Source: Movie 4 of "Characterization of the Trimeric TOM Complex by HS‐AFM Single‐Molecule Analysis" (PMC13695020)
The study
The authors purify the TOM complex, the protein entry gate of the mitochondrial outer membrane, from budding yeast (Saccharomyces cerevisiae) in detergent, and image single particles by high-speed AFM to examine their organization and behaviour.

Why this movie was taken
It is one of several recordings of TOM particles under different conditions, here with an anti-PA-tag antibody present. The PA tag is presumably on the receptor subunit Tom20; whether this sample was chemically cross-linked is not stated. There are no cells and no fluorescence: particles lie on APTES-coated mica in buffer and are scanned repeatedly by a tapping tip. Colour shows height, from dark (0) to white (13 nm). Single panel; no labels in the frames seen say which particle is TOM and which is antibody. The related figure gives 2.5 frames per second and a 120 × 84 nm scan; this view appears cropped, about 79 nm wide. Clock 0.0 to 61.2 s; scale bar 20 nm.

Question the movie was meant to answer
How do the shape, height and position of individual particles behave over time during repeated scanning with the antibody present?

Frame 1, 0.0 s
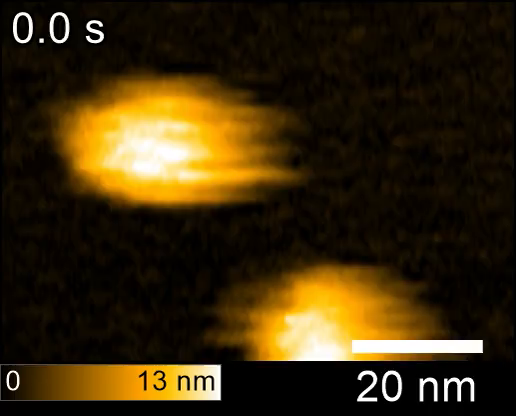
The TOM complex is the gate through which nearly all nuclear-encoded mitochondrial proteins enter. From other structural work, its core is typically two Tom40 β-barrels, the pores, held together by Tom22 and flanked by the small subunits Tom5, Tom6 and Tom7; a trimeric form is also reported in yeast (PMC7522991). Tom20 and Tom70 are more loosely attached receptors whose cytosolic domains catch precursors and pass them to the pore. Here the complex is out of its membrane, its hydrophobic belt presumably covered by detergent, and adsorbed on mica with no import under way. The antibody should bind the PA tag, presumably on Tom20, so the movie can test whether particles carry extra, mobile mass and stay intact under repeated tapping.

At the start, two separate particles sit on otherwise bare substrate. The complete one is about 38 by 20 nm, with an off-centre summit near the top of the 13 nm scale and a lower extension on one side. A core dimer measures roughly 12.5 by 12 by 9 nm (human, PMC7522991), so this particle may be a trimer or larger assembly, or carry receptors, detergent or antibody, though tip broadening also widens it. The extension's streaky edge suggests flexible or weakly held protein moving between scan lines, but tip dragging could look the same. The second particle, similarly tall, is cut off, and neither can be identified as antibody-bound.

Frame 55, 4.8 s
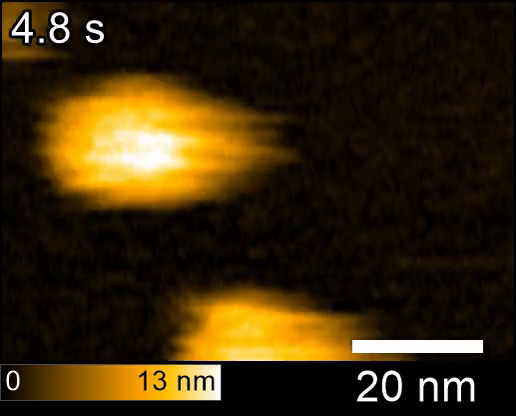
The two particles are held to the substrate with different strength. The complete one stays anchored and intact: its summit remains near the top of the height scale and it shifts by only about 3 nm, mostly after 3.6 s. Its ragged low extension keeps changing outline from scan to scan without growing or detaching, which fits tethered flexible protein or a loosely held edge nudged by the tip.

The cut-off particle slides roughly 10 nm sideways in two bouts, about 5–6 nm between 0.8 and 1.6 s and another 3 nm or so at 4.4–4.8 s, when it also moves about 4 nm out of view. In the first bout the anchored particle stays where it is, so stage drift cannot explain it; the neighbour is probably more weakly adsorbed and moves by thermal motion or tip pushing. In the second, both move the same way, so drift may contribute. Its lower visible height at 4.8 s need not mean lost protein, because its summit may now lie outside the view.

Low streaks cross the bare substrate once, at 3.2 s, probably briefly adsorbed protein, and from 4.0 s a low object enters at the corner beyond the anchored particle. Either could be free antibody, but neither is identifiable, and no binding is visible.

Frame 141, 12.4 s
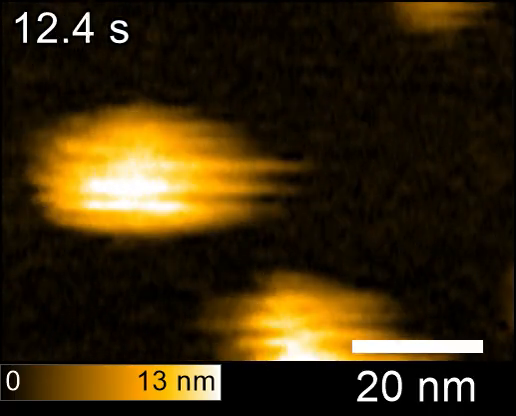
The two particles stay separate and intact but move independently across the mica. The anchored one creeps about 5 nm toward its neighbour, so it is less firmly fixed than it first seemed. The neighbour rocks sideways: it moves about 3 nm one way by 5.2 s, drifts back by 10.8 s, then slides about 7 nm by 12.4 s, roughly half of that in the last scan, and comes 2 nm back into view. These different paths argue against simple stage drift and fit weak adsorption, with thermal motion or tip pushing. The gap between them halves to about 6 nm without contact. The neighbour's summit is back near 13 nm by 5.2 s, supporting the view that its earlier low height was cropping rather than lost protein.

The anchored particle's upper surface is unsettled: its high region changes shape, and at 7.2 s one tall spike reaches about 5–8 nm beyond the usual edge, then is gone. Flexible receptor or bound antibody could do this, but the spike lies along the scan line, so the tip may have dragged it.

The low corner object leaves by 6.0 s. At 9.2 s a low object about 5 nm high, some 20 nm across and bent where it shifted between scan lines, enters from the far edge. It is back at the edge at 9.6 s, reaches in again at 10.4 s, and keeps appearing there to 12.4 s. A body this low and mobile could be free antibody, a TOM subunit or a detached complex. It joins neither particle, so antibody binding remains undemonstrated.

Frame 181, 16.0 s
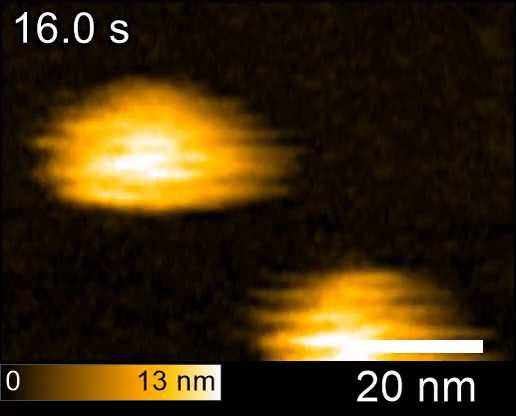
A small mobile object visits the anchored particle for the first time, touches it and leaves again without lasting attachment. It may be the low object at the far edge, which breaks into streaks at 13.6 s. At 14.0 s a low object about 12–15 nm wide and 4–5 nm high sits against the particle's flank. At 14.4 s a compact object of about 11–13 nm and 4 nm high stands clear of it by a few nanometres. None is distinct at 14.8 s, low material touches the upper flank at 15.2 s, with streaks between the two particles, and at 15.6 s a low object is again separate, several nanometres off the flank. By 16.0 s it is gone. Repeated touching and release within two seconds would suit a free antibody probing for the tag, but a loose TOM subunit or protein pushed by the tip is as plausible, and these could be different molecules.

The anchored particle gains no clear mass: its outline becomes more peaked and its high region shrinks, within its usual unrest. It retreats about 3–4 nm, mostly by 15.2 s. The neighbour slides about 7 nm sideways, nearly all by 13.2 s, then jitters, and the gap reopens to roughly 9 nm only in the last scan.

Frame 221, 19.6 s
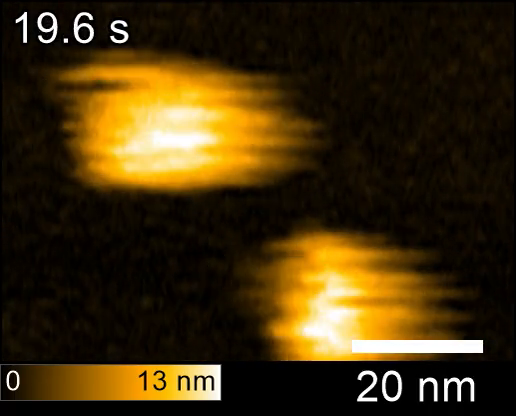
The two particles stay separate and intact, and neither gains or loses a lasting part. Each keeps a summit near 13 nm while sliding on its adsorbed footing. The neighbour moves first, coming about 5 nm further into view by 16.8 s. The anchored particle shifts sideways early but retreats about 3 nm from its neighbour mainly after 16.8 s, so the gap narrows to about 4 nm, then reopens to about 6 nm. They end up displaced the same way, so slow drift may contribute, but the different timing still points to weak adsorption.

More of the neighbour is now visible, and its long edge frays toward the same side as the anchored particle's extension. This weakens the earlier case for flexible protein there, since a scan-direction effect would act on both alike. Brief spikes at 16.8 and 18.8 s fit tip dragging too. At 19.6 s a thin lip, split by a notch, projects from the anchored particle's upper edge; it could be a mobile receptor domain or bound antibody, or the particle shifting mid-scan.

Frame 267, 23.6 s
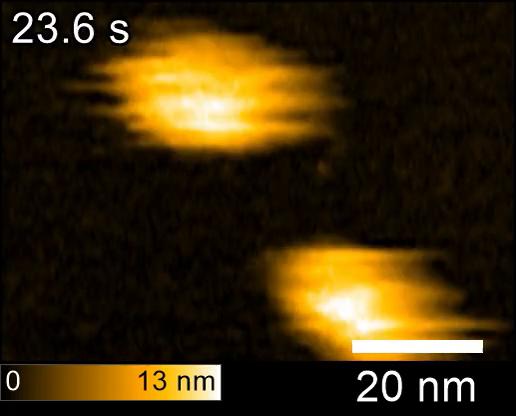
The anchored particle slides steadily across the mica while its neighbour stays put and rocks, so the two separate without a visible piece leaving either. The anchored one moves about 5 nm away from its neighbour and 5–6 nm sideways in small steps. The neighbour's edge moves back and forth by a few nanometres, and the gap widens from 6 to about 14 nm. Shared drift cannot explain this; weak adsorption with thermal or tip-driven creep can.

The anchored particle's summit dips at 20.0–20.8 s but recovers by 22.4 s, so its protein probably tilts or flexes. Its footprint is also becoming smaller: at 23.2–23.6 s its apparent volume is about a tenth below that at 20–22.8 s, perhaps because it tilts or because loosely held material is leaving. Its split lip is gone by 20.8 s, while similar streaks return there later, which fits mobile protein or particle jitter better than a stably bound antibody. Fraying on both sides, in the neighbour at 20.8 s and the anchored particle at 23.6 s, suggests movement between scan lines, not only one-sided tip trailing.

The neighbour's abruptly flat edge at 21.6 s, rounded again by 22.4 s, suggests a mid-scan jump. A low object at the far edge at 20.0 s soon vanishes without binding.

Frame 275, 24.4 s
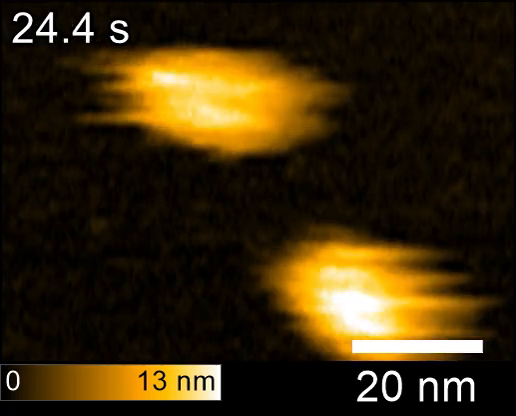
The anchored particle settles into a lower, smaller and turned form while its neighbour stands taller. By 24.0 s its single summit has dropped from near 13 nm into two weaker high patches, which persist at 24.4 s. Within the same interval its apparent volume falls by roughly 15%, its footprint shrinks by about a tenth, its long axis turns by around 10°, and the tail on one side no longer dominates its shape. Its side facing away from the neighbour also changes: thin streaks lie just beyond that edge at 24.0 s, and by 24.4 s they are gone and the edge has pulled in about 4 nm. The complex may have tilted or flexed, as in the earlier summit dip that recovered. Loss of a loosely held receptor, antibody or detergent fits the smaller volume at least as well, but the streaks could equally be the particle jumping between scan lines, and no departing piece is seen.

The neighbour's flat facing edge rounds out again by 24.0 s and its summit region enlarges, probably by rocking or rising into view. Because the two particles change in opposite directions, a uniform change in tip or imaging conditions is unlikely. The gap narrows to roughly 12–13 nm, without contact.

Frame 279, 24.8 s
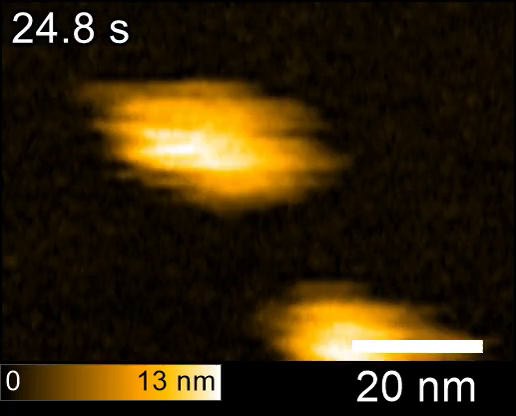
The anchored particle regains a tall summit but only part of its bulk, so the lower form was partly a brief tilt or flex and partly something more lasting. Its two weaker high patches are replaced by one ridge near 13 nm, and a lower shelf extends on the side facing away from the neighbour, bringing it back to about 20 nm across. Its apparent volume is still roughly a seventh below that at 20–22.8 s, and its long axis stays turned by about 10°. A small loss of receptor, antibody or detergent therefore remains possible, as does a new resting pose on the mica; no departing or incoming object is seen.

Both particles are displaced the same way by roughly 7–8 nm within 0.4 s, while the gap between them stays near 13 nm. Unlike their earlier independent sliding, this shared step is best explained by the stage or scan area shifting, which may also have stretched the anchored particle and exaggerated its regained width. The neighbour is now cut off through its summit, so its smaller visible part does not show lost protein.

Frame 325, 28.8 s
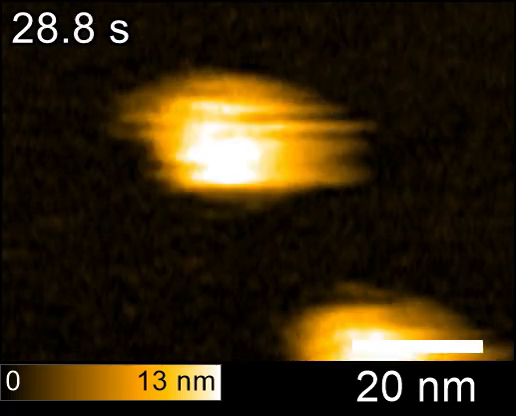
The anchored particle switches repeatedly between a low and a tall form, often from one scan to the next. Its ridge sinks into a broad, patchy top below the scale limit at 26.0–26.4 s. A compact saturated peak appears at 26.8 s, is gone at 27.2 s, returns larger at 27.6–28.0 s, collapses to two weak streaks at 28.4 s and saturates again at 28.8 s, now about 12 nm across. The extent at the base stays near 40 by 20 nm, so the summit, not the footprint, is what changes.

A mobile domain folding upward and down again, or the complex rocking under the tip, would explain a summit that toggles within 0.4 s; wholesale uprighting should narrow the base. An antibody would have to land and leave several times, with no arrival or departure seen, so it is less likely unless it is already tethered. The cropped neighbour shows no matching alternation, making a general imaging change less likely, though unstable tip tracking on this one tall particle remains possible.

Both particles shift about 4 nm the same way, probably through drift, and their gap stays near 14–16 nm.

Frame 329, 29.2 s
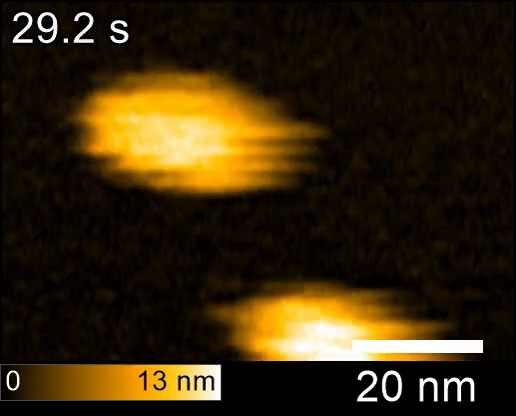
The anchored particle drops out of its tall form within one scan, another step of its low–high switching. The saturated peak of 28.8 s is replaced by a broad, grainy plateau just below the 13 nm limit, while the footprint stays near 38 by 19 nm. An intact complex tilting back, or a raised flexible domain folding down, would probably explain this. An antibody that landed and left again remains possible, but no departing piece is seen. The neighbour still reaches about 13 nm, which argues against a general imaging change.

Both particles are displaced the same way, by about 7–8 nm for the anchored one and 8–9 nm for the neighbour, and the gap between them stays nearly constant. As at 24.8 s, this is probably mostly a shift of the stage or scan area, with any remaining difference due to rocking or sliding of the neighbour.

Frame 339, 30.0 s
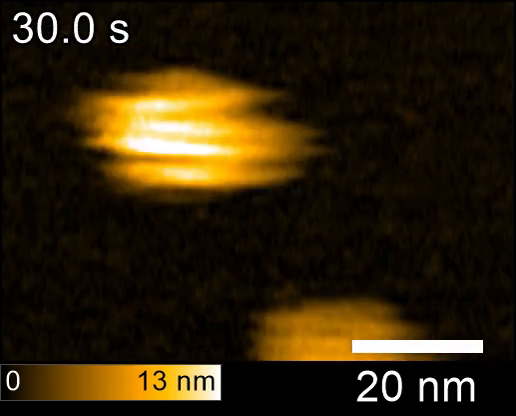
The anchored particle's height now flickers within a single scan, while its neighbour drops to little more than half its height. On the anchored particle, bands at or above 13 nm return by 29.6 s, separated by a lower line, and by 30.0 s several high and low bands alternate across its top while the footprint stays near 38 by 20 nm. At the reported scan speed, neighbouring bands are only about 10–20 ms apart, faster than the switching between scans seen before. A receptor domain or bound antibody flipping, or the complex rocking under the tip, could produce this; unstable tip tracking could too.

The neighbour sinks within one scan after 29.6 s, from a summit near 13 nm to a fairly even plateau near 7 nm, and its visible width shrinks from about 29 to 23 nm. Cropping does not explain this: at 28.0 s about the same depth of it was in view and stood near 11 nm. A low ledge on its facing side at 29.6 s is gone by 30.0 s. The neighbour probably shed an upper layer or tilted over; no departing piece is seen outside it. The opposite height changes argue against a uniform imaging change.

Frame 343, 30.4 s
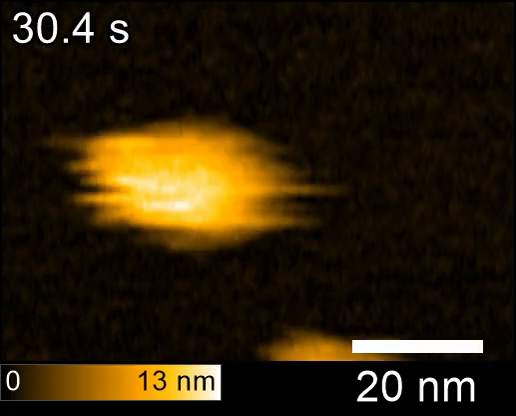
The anchored particle comes out of its flickering phase as an intact body. The alternating high and low bands merge within one scan into a grainy dome, mostly just below 13 nm, with only a small patch near the limit. Its main footprint stays near 38 by 20 nm, so no large part was visibly gained or lost. A mobile receptor domain, bound antibody or rocking complex may simply have slowed or settled, but steadier tip tracking would look the same.

The particle's edges remain restless: thin streaks project on both sides, one reaching about 4 nm beyond its usual outline. Flexible protein or jitter between scan lines fits this better than one-sided tip trailing.

Both particles are displaced the same way, the anchored one by about 7 nm and its neighbour by about 5 nm, probably mainly another stage or scan shift. The small difference narrows their gap to roughly 12–13 nm. Only the neighbour's edge is left in view, so its earlier height loss cannot be tested.

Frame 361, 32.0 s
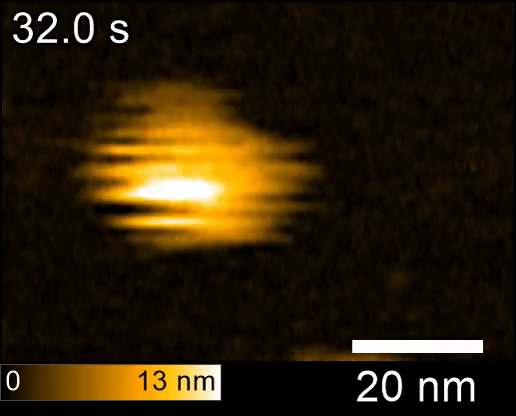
The anchored particle starts fluctuating again within one scan, so the settled state at 30.4 s was only momentary. Bands above 13 nm appear near its neighbour-facing side at 30.8 s, then on the opposite half at 31.2 s. They shrink to small patches by 31.6 s and give way to one saturated peak about 14 nm long at 32.0 s. A flexible receptor domain, a bound antibody or a rocking complex could shift the high point this way, as could unstable tip tracking.

In the last scan the particle spreads: a lower lobe, about 17 nm wide, extends 6 nm from the side facing away from the neighbour, while the opposite edge stays put. A domain swinging down onto the mica or an antibody landing there would fit in size, but no arrival is seen. Because the lobe lies across the scan lines, simple tip trailing is unlikely, though a mid-scan slide could stretch the particle.

The neighbour recedes about 3 nm, mainly after 31.2 s, widening the gap to roughly 15 nm.

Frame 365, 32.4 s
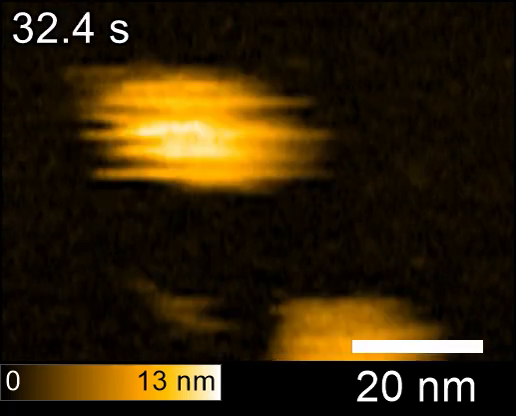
The anchored particle returns to its compact form within one scan, losing the 6 nm lobe and with it the spread seen at 32.0 s. It is again about 40 by 20 nm, and its saturated peak softens into a broader, patchy summit just below 13 nm, another swing of the same fluctuation. The summit and the neighbour's edge both move about 8 nm the same way while the gap stays near 15–17 nm, so most of this is a scan-area shift. The earlier lobe is therefore better read as the particle being stretched by such a shift mid-scan than as an antibody landing, though a domain folding back in remains possible.

The neighbour comes back into view still low, near 7–8 nm. About 9 nm of it is visible, as much as at 28.0 s when it reached 11 nm, so the drop at 30.0 s has lasted more than two seconds and real loss of material is now more likely than a passing tilt.

A low, streaky object about 16 nm long now lies beside the neighbour, some 7 nm away. Even allowing for the shift, its upper part should have been in view at 32.0 s, so it probably just adsorbed or slid in. It could be free antibody, a loose subunit or protein shed by the neighbour; it touches neither particle.

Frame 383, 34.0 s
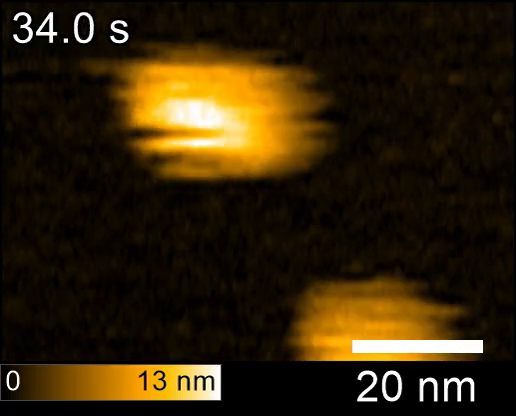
The anchored particle keeps switching height while staying in one piece. A small saturated peak at 32.8 s subsides into a patchy dome at 33.2 s, rises into two merged high areas above 13 nm at 33.6 s, then shrinks at 34.0 s to a compact peak and a thin high strip, with a low line between them. A flexible receptor domain, bound antibody or rocking complex could do this, but such line-by-line switching could also be tip tracking. Faint ripples cross the substrate at 33.6 s, so instrument vibration may have contributed then, although the neighbour does not rise with it.

The low object beside the neighbour becomes compact, about 8 nm across, shifts some 4–5 nm toward the anchored particle by 32.8 s, and is gone at 33.2 s. It probably desorbed or moved away as weakly held protein. No contact is seen, and the anchored particle is lower just then, so its later peak is not evidence of binding. The gap stays near 15 nm.

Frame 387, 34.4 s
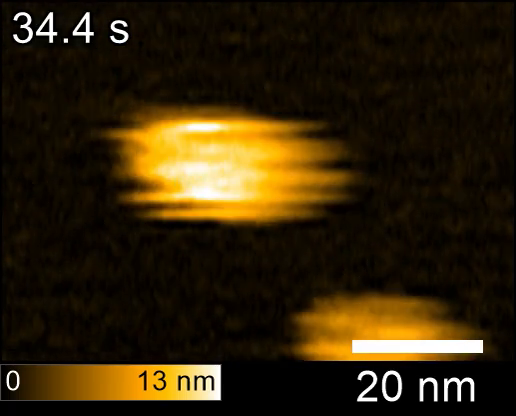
The anchored particle lurches toward its neighbour and swings back to a broadly tall state within one scan, still in one piece. It moves about 7–8 nm while the neighbour's edge recedes only about 2–3 nm the same way, so their gap shrinks from 15 to roughly 11 nm without contact. Part of this is probably another scan-area shift. The remaining 4–5 nm could be the weakly adsorbed particle slipping, or a shift under way between the scan lines that cross the two particles.

The compact peak spreads into a patchy high region near 13 nm, with a separate thin high strip at the edge facing away from the neighbour, while the footprint stays close to 38 by 18 nm. Both ends fray into several fingers, as a rocking complex or flexible receptor domains would produce, though tip-tracking instability remains possible. The neighbour's visible part stays near 8 nm, and no free object arrives, so the rise gives no evidence of antibody binding.

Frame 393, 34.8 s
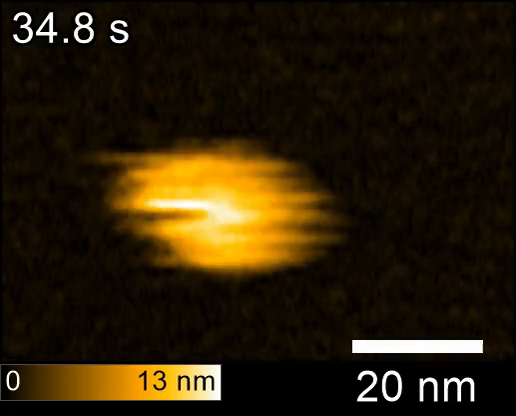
The anchored particle drops back from its broadly tall state, and its height switching is now confined to one end. Most of its top settles to a plateau clearly below 13 nm, leaving a compact central summit. From that summit a saturated strip about 10 nm long runs toward one end, with a low notch directly beside it, while the opposite half changes much less between those scan lines. This local contrast fits a swinging receptor domain or bound antibody somewhat better than rocking of the whole complex, although a brief tip-tracking error along one line could look the same. The footprint stays near 38 by 20 nm, so no large part was visibly lost.

The particle's centre moves about 6–7 nm toward where the neighbour lay, and the neighbour disappears from view. It needed to move only about 10 nm, so a scan-area shift plus slight sliding, perhaps reopening the gap to at least 13 nm, is the likeliest explanation. Desorption cannot be excluded.

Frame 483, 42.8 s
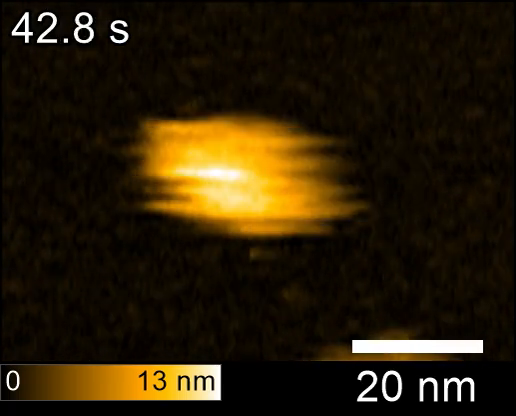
The anchored particle stays in one piece, near 38 by 20 nm, and its mobile parts now recur at the same places. Its summit keeps switching from scan to scan: two ridges at or above 13 nm (36.0 s), one large saturated ridge (36.4 s), no saturated area at 38.4 s, a long saturated strip at 39.2 s, several bands at 40.8 s and finally a short strip. The strip and adjoining notch of 34.8 s reappear at the same end at 41.6 s, more weakly at 42.8 s. A lip about 4–7 nm long projects from the edge facing away from the neighbour in most scans from 37.2 to 41.6 s, and is gone at 42.8 s. This recurrence fits a tethered receptor domain or bound antibody, though poor tip tracking on a steep flank could recur too.

On the neighbour-facing flank, a thin strip about 15 nm long and 5 nm high lies just off the particle at 39.2 s, and another trails well past its end at 42.4 s. Each is gone in the next scan, as weakly held protein caught on a few scan lines would be, and the particle is not measurably smaller afterwards.

The particle shifts about 5 nm away from the neighbour's side, more than half by 37.6 s. A low edge returns there from about 39 s, clearest at 40.0 s, about 14 nm away, then slips in and out of view. It is probably the neighbour, making its earlier desorption less likely. Brief streaks and specks nearby show no lasting attachment.

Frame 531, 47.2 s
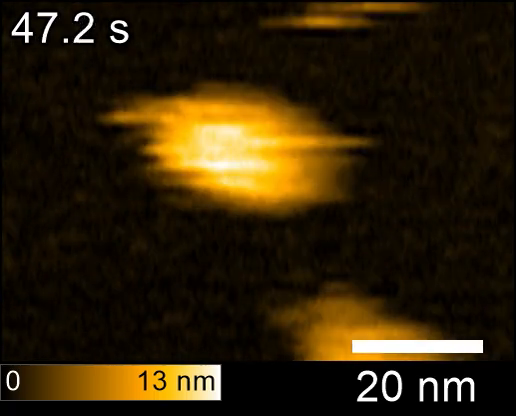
The anchored particle briefly becomes quiet and compact, then resumes fluctuating without visibly losing a part. A narrow high strip beside a notch at 43.6 s gives way within one scan to a saturated peak about 12 nm long with much smoother edges. The peak is already gone at 44.4 s, and by 44.8 s a notch and fringe have returned. The summit peaks again at 45.2–46.0 s and is broad and patchy at 47.2 s, with thin projections on both sides. Flexible domains or bound antibody could fold onto the body and swing out again. Tracking error on a steep flank should be less intermittent, though varying tip contact remains possible.

The neighbour comes back into view as a broad body, making its earlier desorption unlikely. It stands only about 7 nm high with some 10 nm of it visible, so it has not regained the 13 nm it had before 30 s. After 44.8 s both particles shift the same way, probably with the scan area, but the neighbour moves about 9 nm against 4 nm, so it also slides or rocks; the gap ends near 13 nm.

Thin streaks cross the substrate near the particle at 46.4–46.8 s, and at 47.2 s streaky, mobile material enters beyond its opposite side, against that shift. It could be free antibody or loose protein, but no lasting contact is seen.

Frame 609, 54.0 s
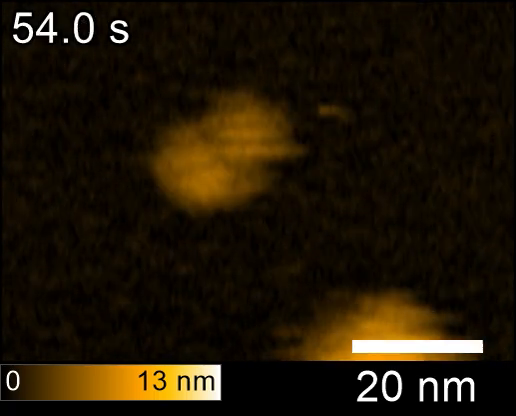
The anchored particle breaks up within about two seconds, and this time a piece is seen leaving. Until 51.2 s it keeps switching height at near 36 by 19 nm, saturating broadly at 48.0 and 49.6 s, with loose streaks off its far flank at 50.4 s. At 51.6 s its body is suddenly lower and shorter, while one strip saturates the scale and trails well beyond its flank. At 52.0 s the body stands near 9 nm with a strip about 16 nm wide lying clear of its far side. At 52.4 s a separate body about 20 by 13 nm and 6–7 nm high sits beside it. At 52.8 s mobile material is scattered on several sides, and by 53.2 s all of it is gone.

A smoother two-lobed remnant about 20 by 15 nm and 5 nm high stays behind, with only about a quarter of the apparent volume held at 51.2 s. The neighbour, already lower since 30 s, keeps its height, arguing against a general imaging change.

The lost protein was probably weakly held and slid or peeled off, perhaps pushed by the tip. In companion recordings from this study, titled as a trimeric TOM complex splitting into a dimer and a monomer, each lobe is about 13 nm wide. The remnant may therefore be two TOM units, and the departing body a further unit, antibody, or both; none can be identified by shape alone. The earlier particle is better read as a loosely held assembly, its fluctuations perhaps partly from the piece that left.

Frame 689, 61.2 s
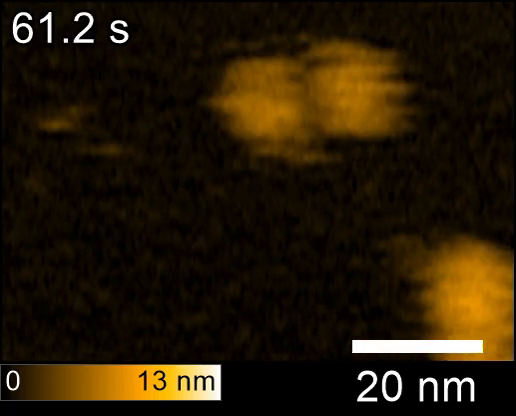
The remnant of the anchored particle behaves as two loosely coupled bodies and neither regains nor sheds visible mass. Its lobes, each about 12–15 nm wide and 5 nm high, lie close together until 57.6 s, with a shallow groove at 56.4 s. They then separate by a deep cleft at 58.4 s, close again at 59.6–60.4 s and lie side by side at 60.8–61.2 s. Their centre spacing is about 9–10 nm when closed and 12–13 nm when open, and their axis turns by about 35–40°, much of it between 57.6 and 58.0 s, which fits a weakly held pair pivoting thermally or under tip pushing.

In a companion recording from this study, titled as a trimeric TOM complex dissociating into a dimer and a monomer, the lobes are about 13 nm wide and sit 11–14 nm apart. The match in width and spacing makes two TOM units in a loosened dimer the leading reading, although these lobes are 1–2 nm lower. Against it, each lobe is as wide as a whole core dimer in cryo-EM, about 12.5 nm (human, PMC7522991), unless the tip broadens it; two core complexes, or TOM plus antibody, remain possible.

Both particles drift about 15 nm the same way, probably with the scan area. Low streaks at 57.2, 59.6 and 61.2 s touch neither, so antibody binding remains undemonstrated to the end.

